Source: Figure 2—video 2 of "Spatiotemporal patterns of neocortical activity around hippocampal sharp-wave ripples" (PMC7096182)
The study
The authors combine wide-field optical imaging of the mouse dorsal neocortex with electrical recording in hippocampal CA1, in natural sleep or under urethane, to relate cortical activity to sharp-wave ripples (SWRs, brief 100–250 Hz hippocampal events).

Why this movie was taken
It is the natural-sleep example of SWR-triggered averaging, in a head-restrained Emx-CaMKII-Ai85 mouse expressing the extracellular glutamate sensor iGluSnFR in excitatory neurons. It is an average over many SWRs, not one event. Top: right-hemisphere cortical window, with lateral to the right and posterior down; colour is mean z-scored ΔF/F0 (black/blue low, red high; −0.1 to 0.35), filtered 0.5–6 Hz. The white dot is probably bregma, as in the paper's figures. Bottom: mean hippocampal LFP (blue, mV); the red vertical line marks current time. The clock runs from −1.00 to 1.00 s, with 0 at SWR centre; imaging was at 100 Hz. Scale bar 1 mm.

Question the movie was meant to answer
Does cortical glutamate signal change around SWRs during sleep, and if so when, where and in which direction?

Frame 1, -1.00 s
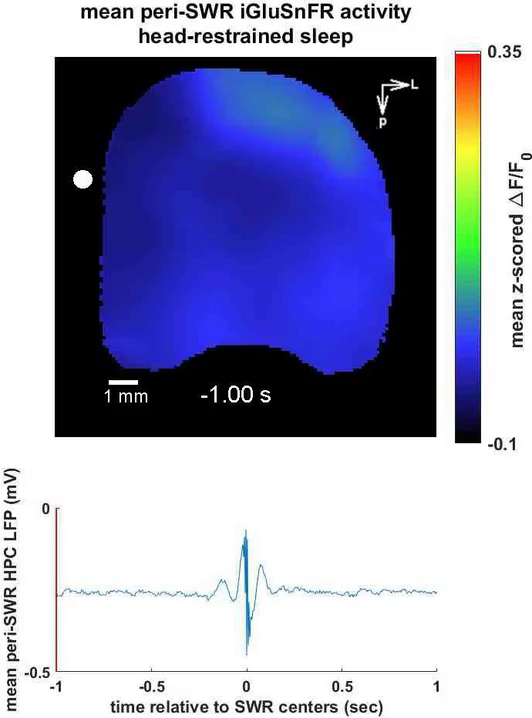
The sleeping mouse's neocortex and hippocampus exchange activity across the synapses this movie averages. In CA1, recurrent drive from CA3 makes pyramidal cells fire in brief synchronous bursts, recorded as sharp-wave ripples. Hippocampal output can reach the neocortex through the subiculum, entorhinal and retrosplenial routes. The cortex in turn alternates during non-REM sleep between depolarised up states and silent down states, and can bias when ripples occur; this exchange is thought to support memory consolidation. iGluSnFR, on the surface of excitatory neurons, brightens when it binds glutamate, so it reports local excitatory release, mostly synaptic input, rather than spiking itself. The window spans frontal and motor areas anteriorly, somatosensory cortex laterally, and visual and retrosplenial cortex posteriorly and medially. The test is whether release changes in step with ripples, and whether cortex leads or follows.

One second before the ripple, the cortex sits near its mean: glutamate signal is around zero or slightly below over most areas, lowest medially and centrally, with a modest rise along the anterior and anterolateral margin. That rise is probably residual slow activity loosely timed to ripples, or incomplete averaging. The mean hippocampal LFP is flat here, so CA1 shows no ripple-locked event yet.

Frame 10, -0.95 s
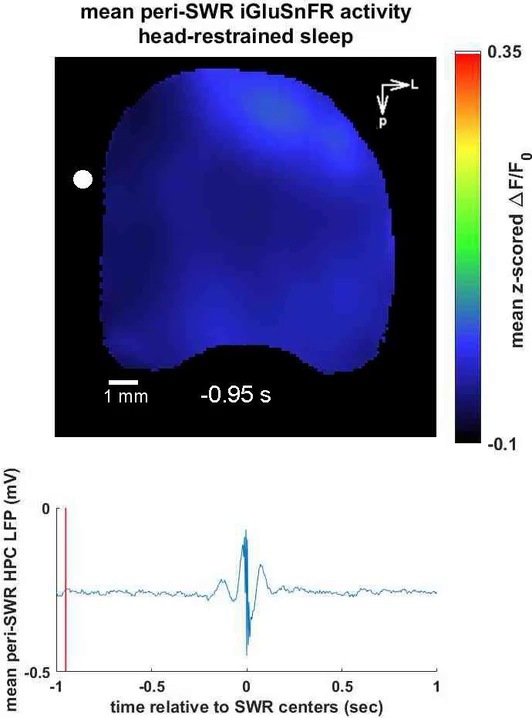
Cortical excitatory release dips slightly and almost everywhere at once, still far from the ripple. Over 50 ms the iGluSnFR average declines steadily: the anterior and anterolateral rise fades but remains the highest region, while medial cortex, probably including retrosplenial areas, and the central area sink furthest below their mean. The areas fall together without a visible travelling front, which suggests a shared slow fluctuation in synaptic drive more than a change in one pathway. When fewer terminals release, astrocyte transporters clear glutamate and the sensor unbinds within tens of milliseconds, fast enough for this decline.

The probable source is slow up/down-state alternation in sleep, weakly aligned to ripple times; some recordings would be heading toward down states here. The change is only a few hundredths of a z-score, so incomplete averaging remains possible, and the 0.5–6 Hz filter would make even noise look smooth. The hippocampal LFP stays flat, so no average CA1 event accompanies the dip.

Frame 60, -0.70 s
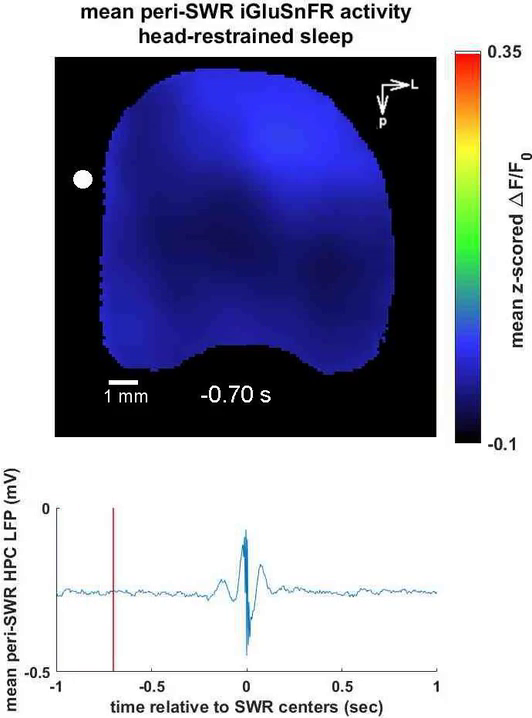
Cortical excitatory release is now diverging by region instead of falling everywhere together. Release drops further in a central band, probably somatosensory and adjoining parietal cortex, lowest near −0.87 s. The band then partly recovers, while a low persists toward its posterolateral end. Meanwhile the medial strip, probably including retrosplenial cortex posteriorly, climbs back toward its mean by −0.70 s, and the anterolateral area stays highest, its peak weakening as its modest elevation broadens.

This weakens my earlier idea of one shared fluctuation: medial cortex is no longer among the lowest areas. Sensory and medial networks have partly separate corticocortical and thalamic inputs, so their slow sleep rhythms may align differently with later ripples. The medial recovery is gradual and small, and at this size leftover averaging noise could explain it. The mean hippocampal LFP remains flat, so these shifts accompany no average CA1 event, and this early rise alone does not show cortex driving the ripple.

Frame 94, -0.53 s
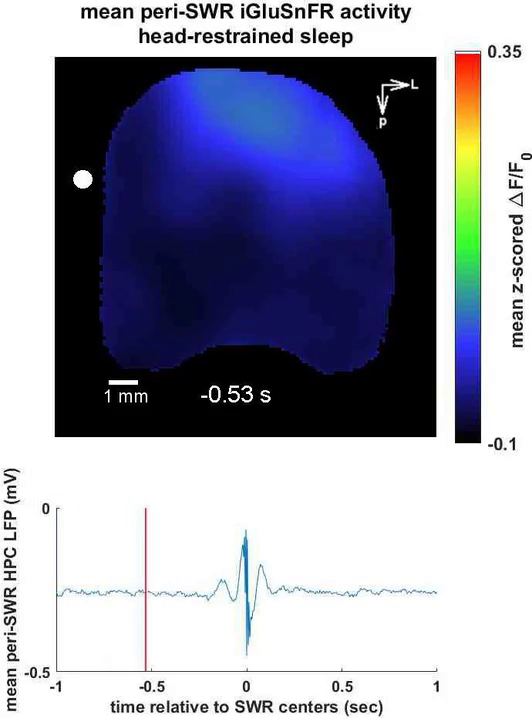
Frontal cortex is gaining excitatory drive while most of the cortex behind it loses it, so an anterior-posterior split now dominates. The anterior and anterolateral elevation changes little until about -0.62 s, then strengthens to roughly 0.05 z, its peak shifting forward and medially into probable motor and frontal areas. The posterolateral low deepens first. Glutamate then falls across central and medial cortex, and by -0.53 s the lowest point is posteromedial, probably in parietal or medial visual cortex.

The medial recovery in my last note was therefore transient, and does not show a lasting separation of medial from sensory networks. Opposite changes argue against a uniform drop in arousal. More likely, slow waves reach regions at different phases: frontal circuits lean toward up states while posterior ones lean toward down states. In other sleep studies slow waves often begin frontally and travel backward (PMC3898840), but no front visibly travels backward here.

CA1's mean LFP remains flat, so this pattern precedes the average ripple without proving that it causes it; temporal filtering could also spread later ripple-locked changes backward.

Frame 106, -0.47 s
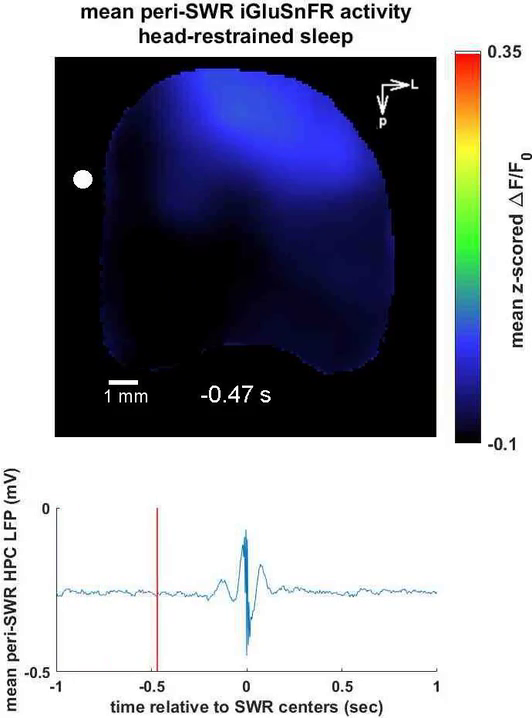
Posteromedial cortex is losing excitatory drive fastest, while the frontal gain has ended. From about -0.51 s the low deepens at a focus in probable medial visual and parietal cortex. By -0.47 s it covers most posteromedial cortex, probably including retrosplenial areas, and reaches the display floor near -0.1 z, so its true depth is hidden. Lateral cortex falls less. The frontal peak holds until about -0.51 s, then slips toward roughly 0.04 z, so the opposite trends I described have become a shared decline from different starting levels.

In more of the averaged events, posteromedial networks are probably entering down states, when recurrent excitation collapses and fewer terminals release glutamate. The low could be spreading between connected areas or deepening in place; its soft edges do not separate these. Retrosplenial and neighbouring midline areas are closely connected with the hippocampal system, so a pre-ripple dip here could reflect cortical timing of ripples. CA1's mean LFP is still flat, making ripple output an unlikely cause.

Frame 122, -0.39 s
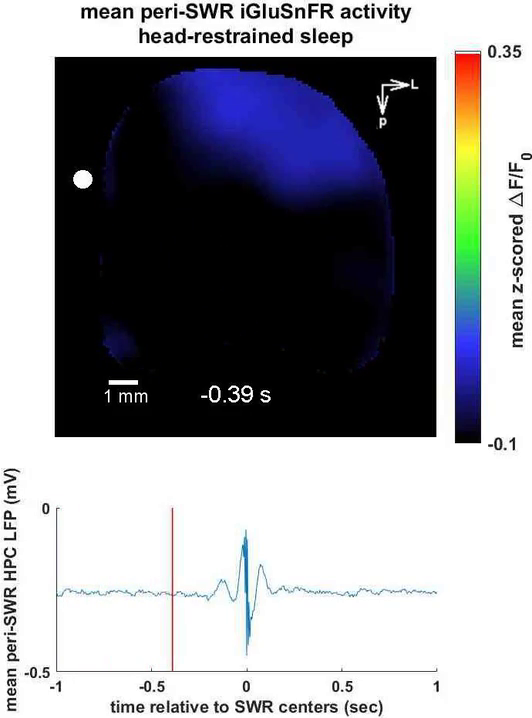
Reduced excitatory release now involves most of the cortex behind the frontal areas, as probable down states become more common across the averaged events. From the posteromedial low, the display floor extends forward along the midline strip toward the midline motor areas and across posterior and central cortex by about -0.43 s. Lateral sensory cortex follows by about -0.40 s, with one far-lateral patch staying just above the floor, and a motor band beside the midline strip is among the last to sink. Anterior and anterolateral cortex stays highest but also slips, from roughly 0.03 z to its mean or slightly below.

This order, midline and posterior before lateral, could be a down state recruiting connected neighbours as recurrent and long-range excitation fails. However, a shared decline from different starting levels would move the floor's edge the same way, so propagation is not established.

The far posteromedial corner, probably retrosplenial or medial visual cortex, instead rises slightly from about -0.47 s while staying below its mean. That may be an early local recovery, though its position at the window's edge makes it uncertain. CA1's mean LFP remains flat, so the widespread loss still precedes any average ripple event.

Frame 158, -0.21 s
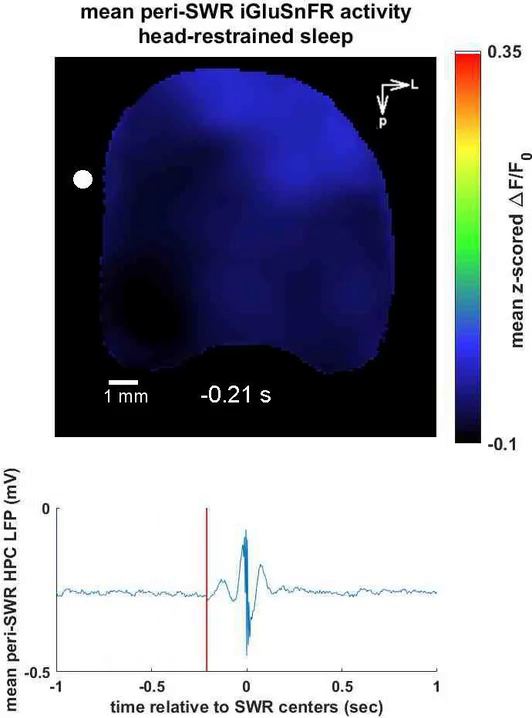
Cortical excitatory release starts to recover behind the frontal areas, as probable down states give way to up states in more of the averaged events. Posterolateral sensory cortex turns upward first, faintly from about -0.37 s. Central cortex follows by -0.24 s, then the medial strip, so by -0.21 s only a posteromedial patch, probably medial visual or retrosplenial cortex, remains at the floor. The last 60 ms are fastest, as expected if recurrent excitation re-engages neighbouring networks. Most areas still lie below their mean.

This lateral-to-medial order could be spreading activation, but lateral cortex had barely reached the floor, and the posteromedial area, an early focus of the low, may simply have further to climb below the clipped scale. Anterior cortex strengthens slightly until about -0.29 s, then slips while the rest rises, so it does not simply share this rebound.

The posteromedial corner's rise I called a possible early recovery vanished by -0.33 s, so it was transient. CA1's mean LFP is still near baseline, just before its first slow deflection, so cortical recovery begins before the average ripple.

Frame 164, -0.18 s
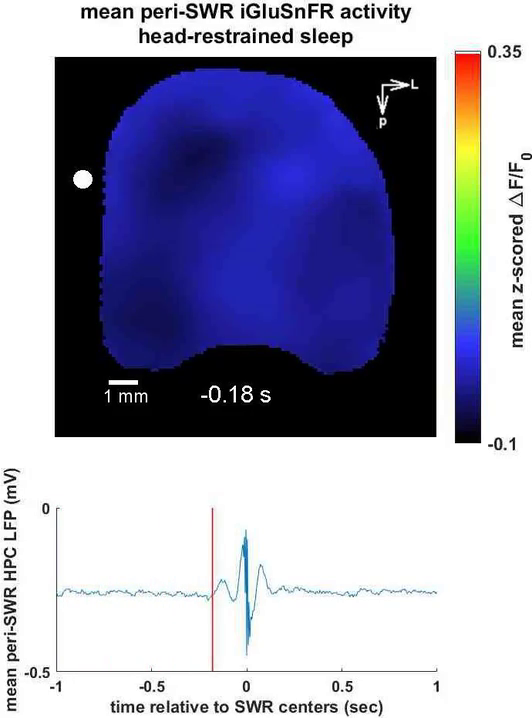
Excitatory release is rebounding quickly across the cortex behind the frontal areas, as would be expected if recurrent and thalamic drive bring more networks back into up states. In 30 ms the midline strip, probably retrosplenial and midline motor cortex, climbs by at least 0.04 z from a deeper level, and the posteromedial low lifts off the display floor. The central-posterior band, probably parietal and adjoining sensory cortex, gains about 0.035 z and comes nearer its mean. A low focus in probable motor or forelimb somatosensory cortex recovers more slowly and is now at least as low as the posteromedial one. The anterolateral area changes little.

Lateral sensory cortex now gains least of the recovering areas and lags the central band, so the lateral-to-medial order in my last note does not hold as a simple sweep. Several areas rise together at different rates, and no front is visible.

CA1's mean LFP is only starting its first slow upward deflection. Returning cortical drive could reach CA1 through entorhinal cortex and bias ripple timing, but this average shows only the order of events, and filtering blurs even that.

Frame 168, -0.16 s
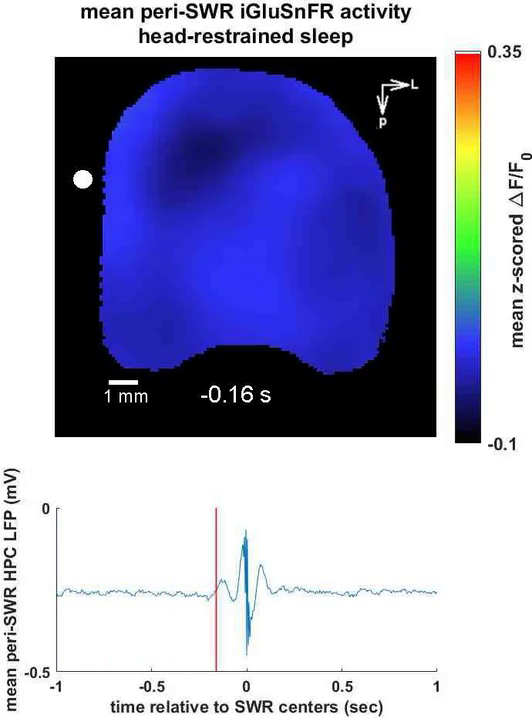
Excitatory release keeps returning, and the midline networks still recover fastest. In 20 ms the medial strip beside the probable bregma mark, likely midline motor, cingulate and anterior retrosplenial cortex, brightens until it matches the central-posterior band, which itself reaches about its mean. The posteromedial low fills in almost completely. The motor or forelimb focus still lags and is now clearly the deepest low, flanked by recovering cortex on both its medial and posterolateral sides. Lateral sensory cortex rises more slowly, and the anterolateral area hardly changes.

Because the midline and central areas brighten as separate patches, a single spreading front is unlikely. Shared thalamic or long-range corticocortical drive could re-engage them together, while motor networks probably leave their down states later. Midline areas are well connected with the hippocampal system, but this does not show them driving CA1, whose mean LFP is just climbing its first small slow deflection, with no ripple yet.

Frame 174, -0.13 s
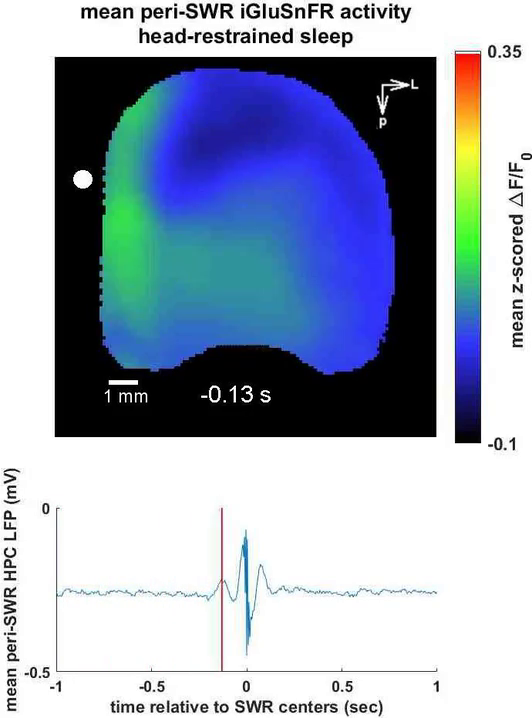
The midline networks move from recovery into net activation: excitatory release there climbs well above its mean and becomes the strongest in the window. The medial strip rises from near its mean to roughly 0.12 z in 30 ms, speeding up as it goes. Its peak lies just behind the probable bregma mark, likely in anterior retrosplenial cortex, and a weaker arm runs forward along midline motor or cingulate areas. Central-posterior cortex, probably parietal and medial visual, reaches about 0.07 z and merges with the strip. Lateral cortex only nears its mean, and the frontal-motor low fills slightly, so the earlier frontal-high pattern has reversed.

Both areas brighten in place before joining, which favours shared input, perhaps anterior thalamic or long-range corticocortical, over a wave leaving one site. The sharp edge against the motor low suggests that recruitment follows connected networks. CA1 is near the crest of its first small deflection, so this surge precedes the average ripple, though both could answer a common drive.

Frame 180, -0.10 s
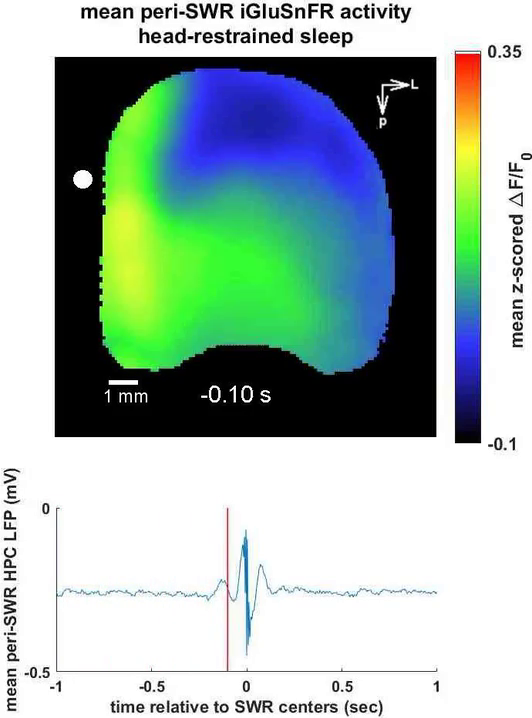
Retrosplenial and neighbouring midline networks keep gaining excitatory drive, and the activation now takes in most of the cortex behind the frontal areas. In 30 ms the medial strip rises from roughly 0.11 to 0.22 z, its peak lengthening backward through probable retrosplenial cortex while the forward midline arm strengthens. Parietal and medial visual areas climb to about 0.12-0.15 z and lateral sensory cortex only to about 0.04-0.07 z. The frontal-motor low retreats forward as its posterior part fills, but its core barely changes.

Each area brightens in place, with the largest gain medially, and no crest travels laterally. This favours a shared drive weighted toward midline networks, amplified by local recurrent excitation as up states begin, though a fast spread blurred by averaging and filtering remains possible. CA1's mean LFP is falling from its first small crest and has not reached its main deflection, so output from the centred ripple is an unlikely trigger. Earlier ripples at variable times could still contribute without showing in the average LFP, and filtering could smear some later release backward.

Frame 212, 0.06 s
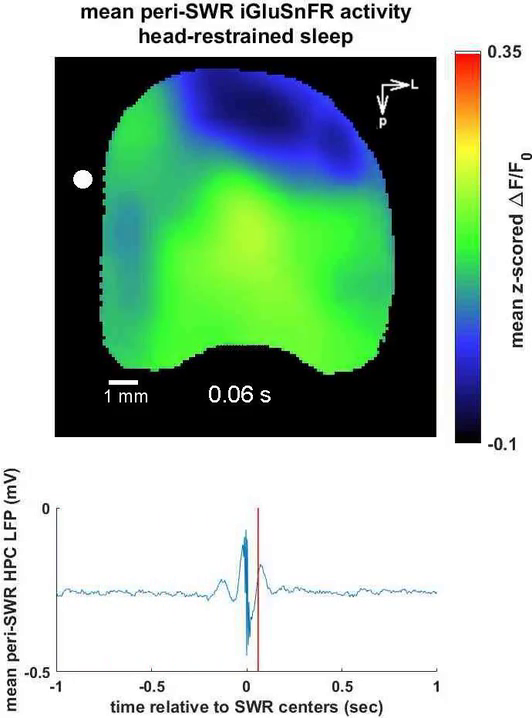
Retrosplenial cortex completes a brief surge of excitatory release around the ripple, then loses it while sensory networks stay active. The medial strip passes the display ceiling of 0.35 z near -0.04 s and is already falling by -0.02 s. A posterior retrosplenial focus outlasts the rest at zero, but by 0.06 s the strip is down to roughly 0.07-0.08 z. Central cortex, probably parietal and somatosensory, peaks at about 0.20 z near -0.01 s and is still about 0.19 z at 0.06 s; lateral cortex reaches about 0.13 z near zero. Midline and central areas reach half of their peaks within about 10 ms of each other, lateral ones 10-30 ms later. The strongest signal then shifts laterally mainly because the medial strip collapses, so this is not clear evidence of a travelling wave.

The retrosplenial peak precedes the ripple's centre, consistent with cortical drive biasing CA1, though a shared input could time both. Zero marks the centre rather than the onset, and CA1's main deflection starts near -0.06 s, so early ripple output could help to end the surge. Elsewhere, CA1 reaches retrosplenial cortex through the subiculum within milliseconds and recruits feedforward inhibition there (PMC7181800). Synaptic depression is another possibility, and filtering blurs these lags.

The frontal-motor low deepens to about -0.06 z, so the core of those networks does not join the activation and may be more often in down states.

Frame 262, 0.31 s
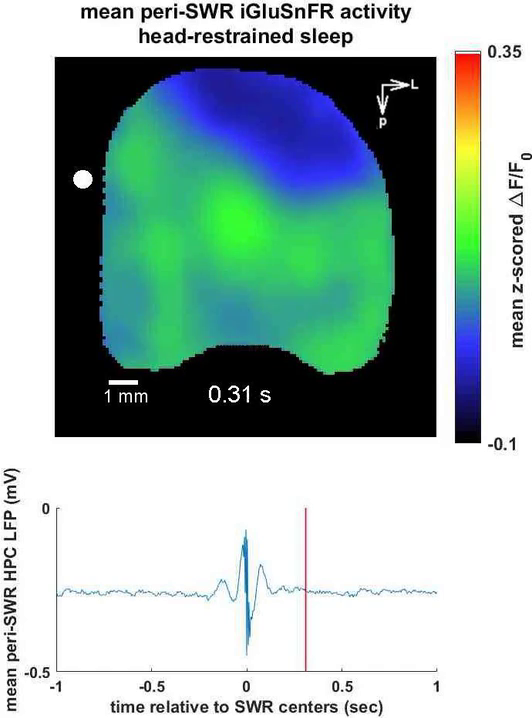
Sensory cortex now loses its post-ripple excitatory drive slowly, as up states probably end at different times across the averaged events. Central cortex, probably somatosensory, eases from about 0.19 to 0.18 z by 0.13 s and then declines to about 0.12 z, remaining the strongest area. Posterior parietal and visual areas drop more, mostly after 0.18 s, from about 0.16 to 0.07 z. Elsewhere iGluSnFR responses decay over roughly 20 to 100 ms or more (PMC7255799), so a decline this slow mainly reflects falling release rather than lingering sensor signal.

Retrosplenial cortex reaches a trough near 0.05 z at 0.09 s, then partly recovers to about 0.08 z by 0.17 s. Local inhibition or synaptic depression easing after its surge could explain this, but the recovery is small. The frontal-motor low spreads laterally until about 0.25 s and then contracts, its core weakening to about -0.03 z by 0.31 s; these networks remain outside the activation.

CA1's mean LFP finishes its last clear deflection and is flat by about 0.15 s. Cortical activity therefore outlasts the average ripple, without a second strong surge that would clearly mark hippocampal feedback.

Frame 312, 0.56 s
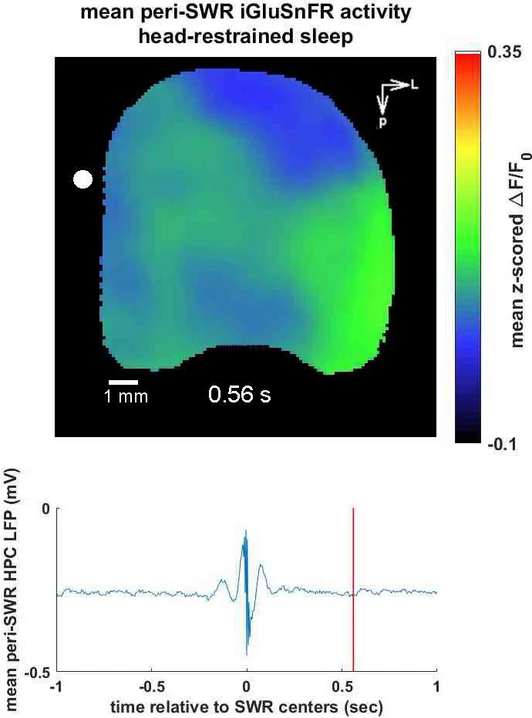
Excitatory release rebounds modestly across most of the cortex outside the central sensory focus, most strongly at the far-lateral margin. The central somatosensory focus holds near 0.13 z until about 0.35 s, then fades to roughly 0.09 z by 0.45 s, as expected if its up states end in more of the averaged events. The medial retrosplenial strip dips to about 0.04-0.05 z at 0.40-0.42 s, with its posterior corner near its mean, so its earlier partial recovery was not sustained.

From about 0.42 to 0.53 s many areas then rise together. The medial strip regains about 0.08 z before slipping again, and the frontal-motor areas climb from about -0.02 to 0.02 z. The far-lateral margin, probably secondary somatosensory, auditory and temporal association cortex, goes from about 0.10 to 0.14 z and becomes the strongest area. Central cortex stays flat meanwhile. The shared timing suggests a second, weaker wave of drive that reaches most networks but not the one that was active longest, perhaps because adaptation or synaptic depression limits it. No crest crosses from central to lateral cortex, so activity is not simply handed on.

CA1's mean LFP stays flat, so this late rise accompanies no second average ripple; weakly locked slow sleep rhythms or incomplete averaging could produce it.

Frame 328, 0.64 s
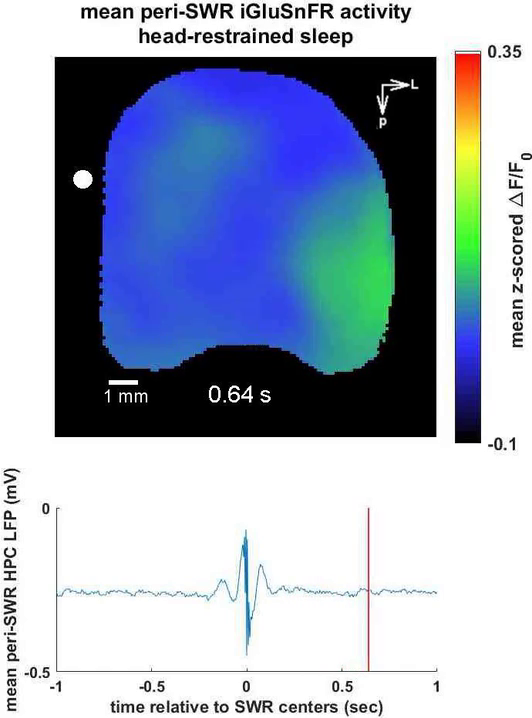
Most of the cortex now loses its remaining excess excitatory release together, so activity returns toward its mean instead of moving on to another region. Over 80 ms the central somatosensory area falls fastest, from about 0.08 to 0.03 z, while parietal, visual and medial retrosplenial areas fall from about 0.06 to 0.03 z. The far-lateral sensory margin stays strongest but drops from about 0.14 to 0.10 z, shrinking from its anterior and posterior ends toward its middle. A faint elevation in probable medial motor cortex remains at about 0.05 z. The frontal-motor recovery stalls near 0.02 z, so these networks do not take over the activity.

The decline is shared in timing but not in size: it is largest in the centre and almost absent frontally, which fits a common fall in drive laid over regional differences. Up states are probably ending in more of the averaged events, or their timing relative to ripples is becoming too variable to survive averaging. CA1's mean LFP stays flat, so no average hippocampal event accompanies the decline.

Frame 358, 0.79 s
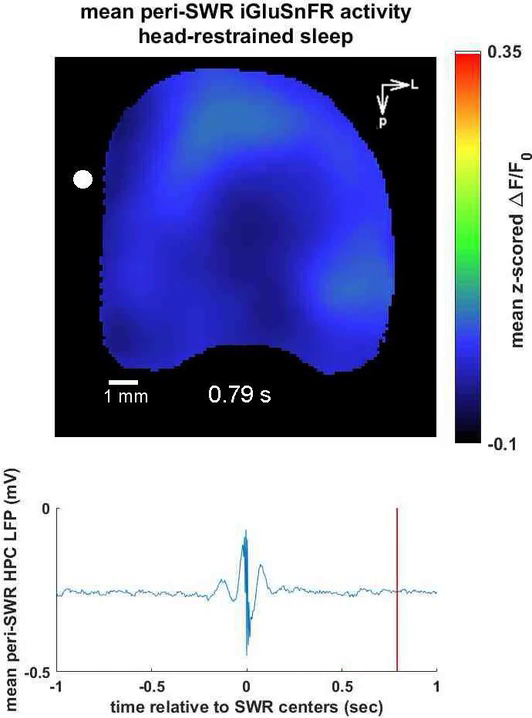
Central sensory cortex falls below its mean excitatory release, probably because down states are becoming more common there after the long post-ripple activation. A low appears by about 0.70 s in probable somatosensory cortex, deepens to roughly -0.04 z and extends backward into parietal and visual areas. These networks held the longest post-ripple drive, so adaptation currents or synaptic depression may now favour silence. However, the 0.5 Hz high-pass can itself create an undershoot after a sustained rise. The anterior midline strip, probably midline motor or cingulate cortex, sinks about as far without having held such long activity, so adaptation alone does not explain the decline.

Frontal-motor cortex instead strengthens from about 0.02 to 0.04 z, its elevation shifting forward and laterally as the arm behind it fades. It now rivals the far-lateral margin, which shrinks from 0.10 to about 0.04 z. The frontal-high, posterior-low split resembles the one before the ripple, hinting at a slow sleep cycle loosely locked to ripples, though it is weak enough for incomplete averaging. CA1's mean LFP remains flat.

